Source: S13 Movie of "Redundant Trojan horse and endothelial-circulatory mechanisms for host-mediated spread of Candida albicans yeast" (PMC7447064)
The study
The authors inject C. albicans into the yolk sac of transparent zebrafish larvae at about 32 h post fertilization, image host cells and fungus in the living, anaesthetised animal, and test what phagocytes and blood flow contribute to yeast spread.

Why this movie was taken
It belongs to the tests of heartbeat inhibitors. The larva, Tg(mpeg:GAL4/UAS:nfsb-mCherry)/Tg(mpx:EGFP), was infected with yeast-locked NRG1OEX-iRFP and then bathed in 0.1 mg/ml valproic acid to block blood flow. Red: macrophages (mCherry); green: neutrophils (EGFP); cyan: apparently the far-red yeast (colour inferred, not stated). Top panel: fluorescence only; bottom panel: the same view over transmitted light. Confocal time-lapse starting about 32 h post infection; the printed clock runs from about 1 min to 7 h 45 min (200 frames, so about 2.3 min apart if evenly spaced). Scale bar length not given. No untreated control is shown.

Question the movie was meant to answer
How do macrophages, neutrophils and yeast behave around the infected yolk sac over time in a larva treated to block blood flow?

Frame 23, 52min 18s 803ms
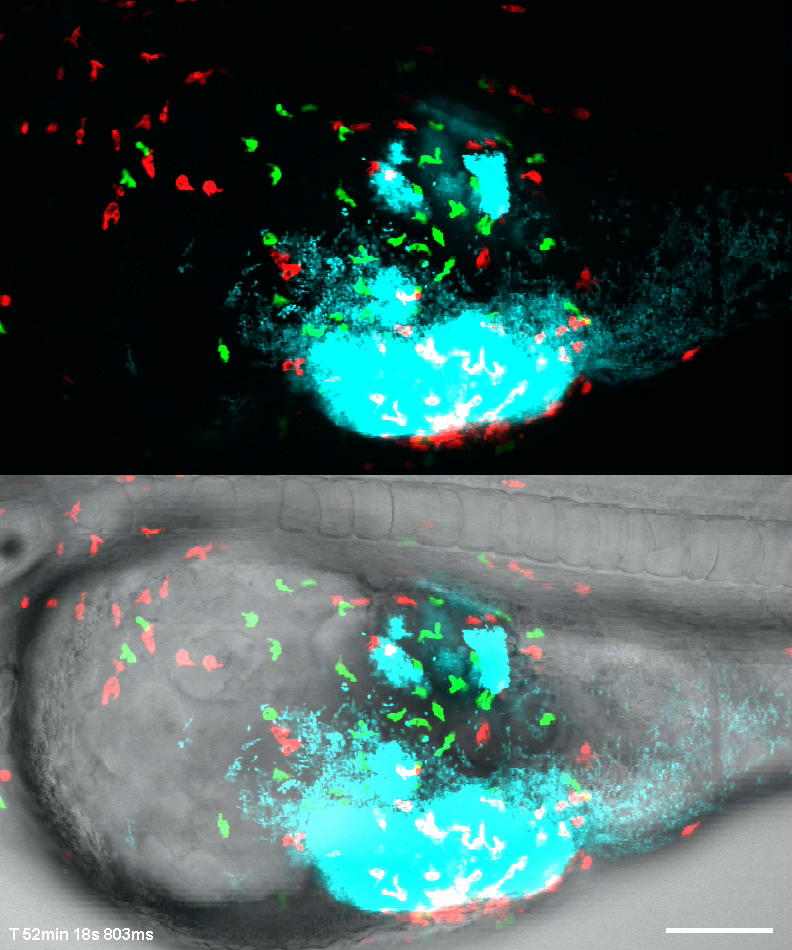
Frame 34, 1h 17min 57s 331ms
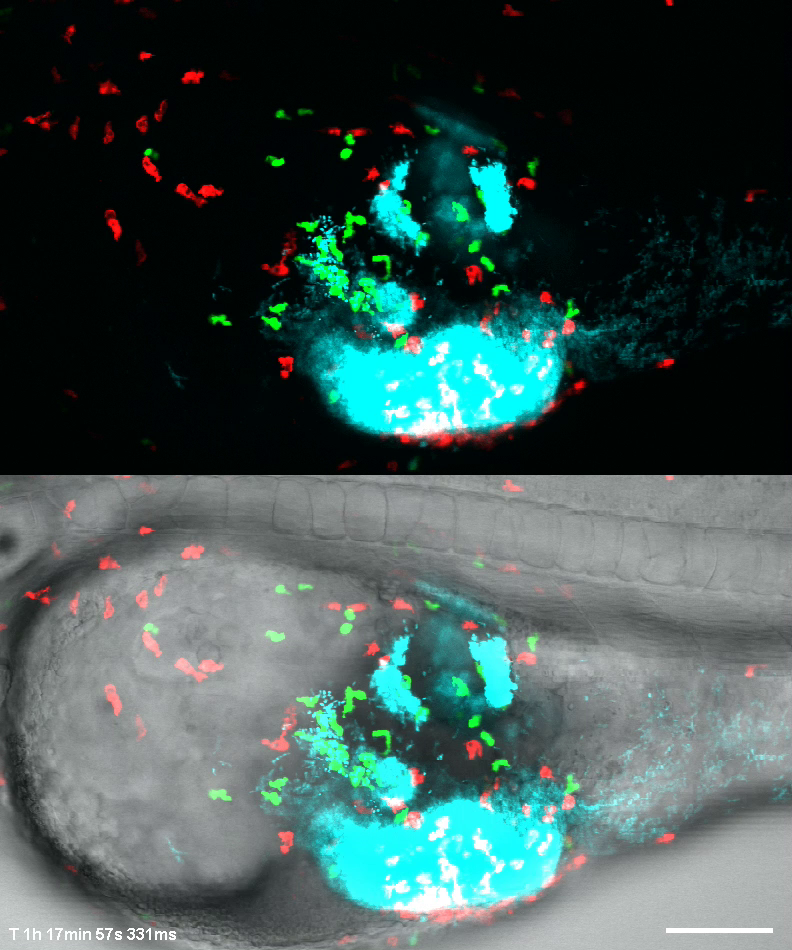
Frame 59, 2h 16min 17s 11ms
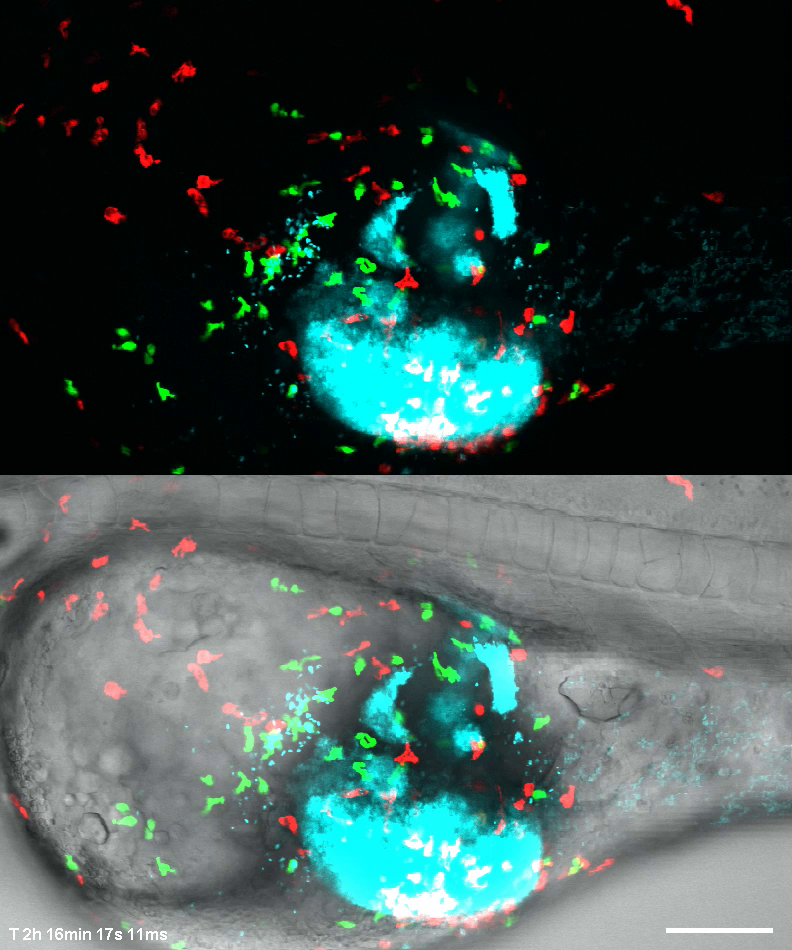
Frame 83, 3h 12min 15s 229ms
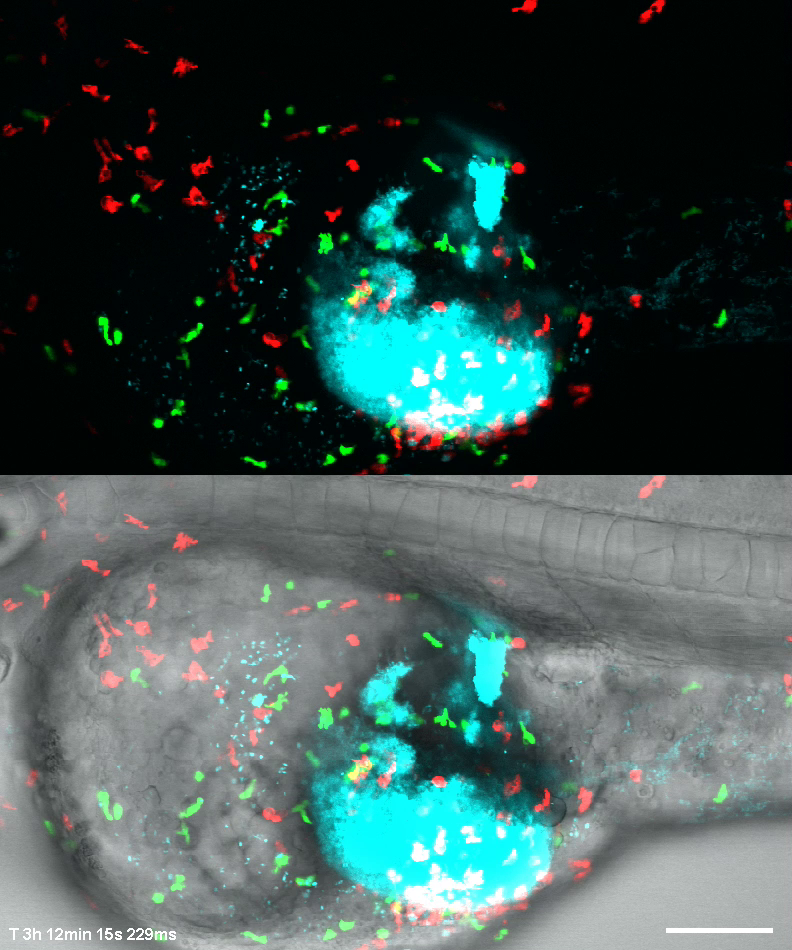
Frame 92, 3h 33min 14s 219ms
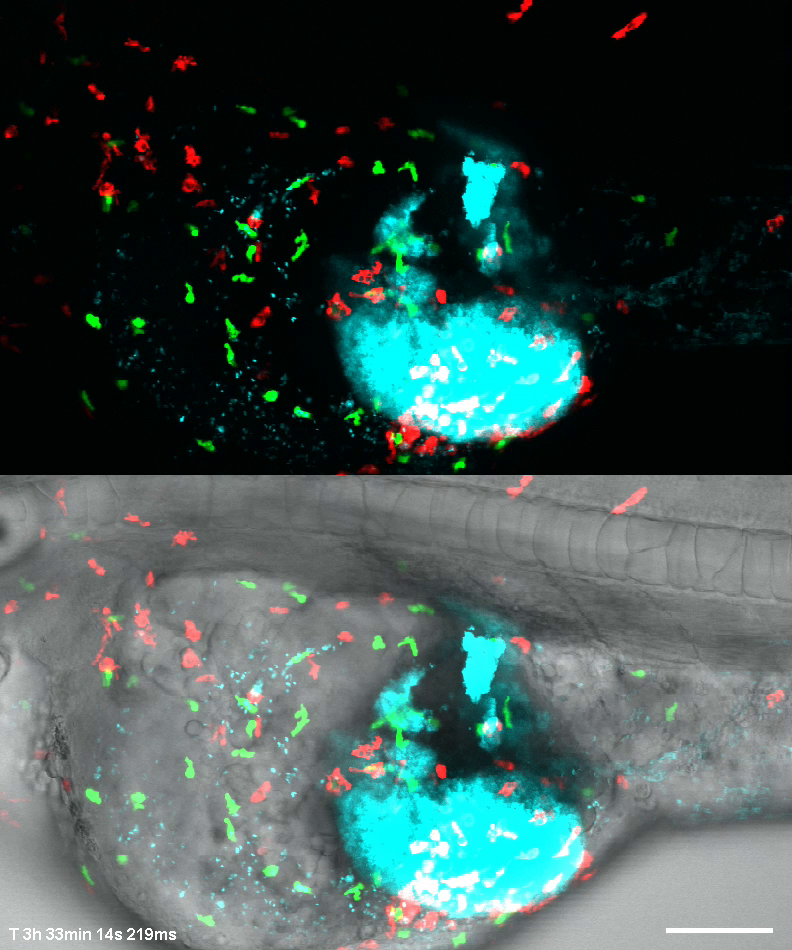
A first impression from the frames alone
A neutrophil leaves a yeast-speckled macrophage carrying yeast, then parks. Seen: at about 2 h a neutrophil with bright yeast signal inside its outline touches a yeast-containing macrophage. It then crawls about seven cell diameters ventrally with the signal moving with it, and nearly stops. Established: phagocytes can carry ingested microbes. Inference: if the yeast came from the macrophage, this would be macrophage-to-neutrophil transfer followed by local transport without blood flow. The carriage is the stronger claim; the source of the yeast is not resolved.

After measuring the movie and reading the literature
Neutrophil carries yeast, probably not from the macrophage
In a zebrafish larva treated to stop its blood flow, one neutrophil carries a clump of Candida yeast about seven cell widths along the yolk and then stays near there, but the macrophage it touched held far too little yeast to have supplied the clump, so this looks like ordinary carriage.

The hand-over proposed by the first reader is not supported, and two tests it needs cannot be run: there are no z-stacks, and the neutrophil's contents just before contact are hidden by saturated yeast colour. What remains is one neutrophil carrying yeast.

That carriage is real. At 2 h (frame 52) a neutrophil with a bright yeast clump inside its green outline abuts a macrophage at the anterior edge of the yeast mass. It shifts about 85 pixels ventrally by frame 70, roughly seven cell widths, while the larva drifts about 2.5 pixels. The yeast stays within 3 pixels of the cell centre in 25 of 25 frames. Empty neutrophils show almost no signal in that channel. A yeast-bearing neutrophil then shuffles in the same small area for over five hours, though its identity is uncertain after about frame 120.

The macrophage is a poor donor, but not perfectly empty. In 3 of the 14 frames before contact (48-50) it shows one or two weak spots; in the other 11 it shows none. Their signal, at most 1,425, is a tenth to a fifth of the neutrophil's load of about 7,700-13,000. Yeast signal around the contact more than doubles when the neutrophil appears (5,428 to 12,987) and falls to 3,292 when it leaves. A hand-over should leave the sum unchanged; here most of the yeast came with the neutrophil. In an exploratory screen of the two inhibitor movies, none of 47 contacts between empty neutrophils and loaded macrophages was followed by a convincing gain; the screen was not validated on a known transfer.

The likely source is the main mass. Two neutrophils are at its edge at frame 50, and a thin green crescent lies on that edge at frame 51, about 20 pixels from where the laden cell appears. That this is the same cell is inference. Against my reading, the macrophage's weak spots vanish by frame 51, a bright spot lies at the junction at frame 50, and loose specks nearby mostly disappear by frame 52, so small contributions from these remain possible.

The event is ordinary. Laden neutrophils appear in 14 of 17 sampled frames here and 17 of 17 in the terfenadine movie, and by eye in S1 and S2. The source paper already reports neutrophils carrying yeast and phagocyte spread without blood flow; S10 Fig holds no single-cell data. The nearest exchange, conidial shuttling in zebrafish, runs from neutrophil to macrophage, and its authors did not see the reverse. This movie does not change that.

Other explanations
1. Macrophage-to-neutrophil transfer of a small share. For: contact f52-54, weak spots on the macrophage at f48-50 and f54, none at f55-59. Against: load mismatch and rising local sum; 7 of 7 detections of neutrophils touching this macrophage at f63-71 have 0-3 bright pixels, though the macrophage then had little to give, so this is weak; 0 of 47 screened contacts elsewhere. About 6%. Transfer of the whole load: about 1%.
2. Already loaded, but from the dorsal cluster about 45 px away. For: neutrophils there overlap yeast. Against: twice the distance in one interval, while tracked steps reach 25 px. About 10-15%, contained in the 'already loaded' 80%.
3. Loose specks eaten between f51 and f52. For: specks near (285-294, 321-329) mostly gone by f52. Against: whole-area signal at f51 is less than half of that at f52. About 10% as the main source.
4. Projection coincidence. Against: co-movement in 25 of 25 frames through turns. Under 3%. Surface attachment rather than uptake remains open.

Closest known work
PMC7447064 (source, passages opened): the same kind of carriage, also without blood flow; nothing new is left beyond this one cell's path.
PMC6746390 (passages opened): zebrafish shuttling of conidia, neutrophil to macrophage, 46 events; no macrophage-to-neutrophil shuttle seen 'despite looking carefully', though the authors do not exclude it. It required z-stacks and a visualised transfer, which this movie lacks. Its introduction cites neutrophils taking up debris of dying macrophages in mycobacterial infection; the macrophage here stays intact and motile.
PMC3430864 (search abstract only): non-lytic expulsion of C. albicans from macrophages in vitro.
PMC6520444 (passages opened): zebrafish swimbladder Candida imaging; no transfer in the passages read.

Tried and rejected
Drift as the cause of movement (about 2.5 px against 85 px). Colour bleed. Irregular timing around contact (steps about 2 min 20 s). My first macrophage mask, which gave 0-6 bright pixels, missed rim and hole spots; a convex-hull mask shows weak spots at f48-50, so the earlier reading 'empty' is withdrawn. Conserved local signal, expected for transfer (not found). Transfer at other contacts (0 of 47 after inspecting one hit); empty neutrophils not touching loaded macrophages became 'loaded' in 20 of 2,517 (S13) and 6 of 857 (S12) steps, so uptake or overlap without such contact is common in absolute number. Laden cell as unique: laden neutrophils are in 14 of 17 sampled S13 frames and 17 of 17 S12 frames; that strict count missed the focal cell in some frames, including f52. The literature search covered PMC titles and abstracts only.

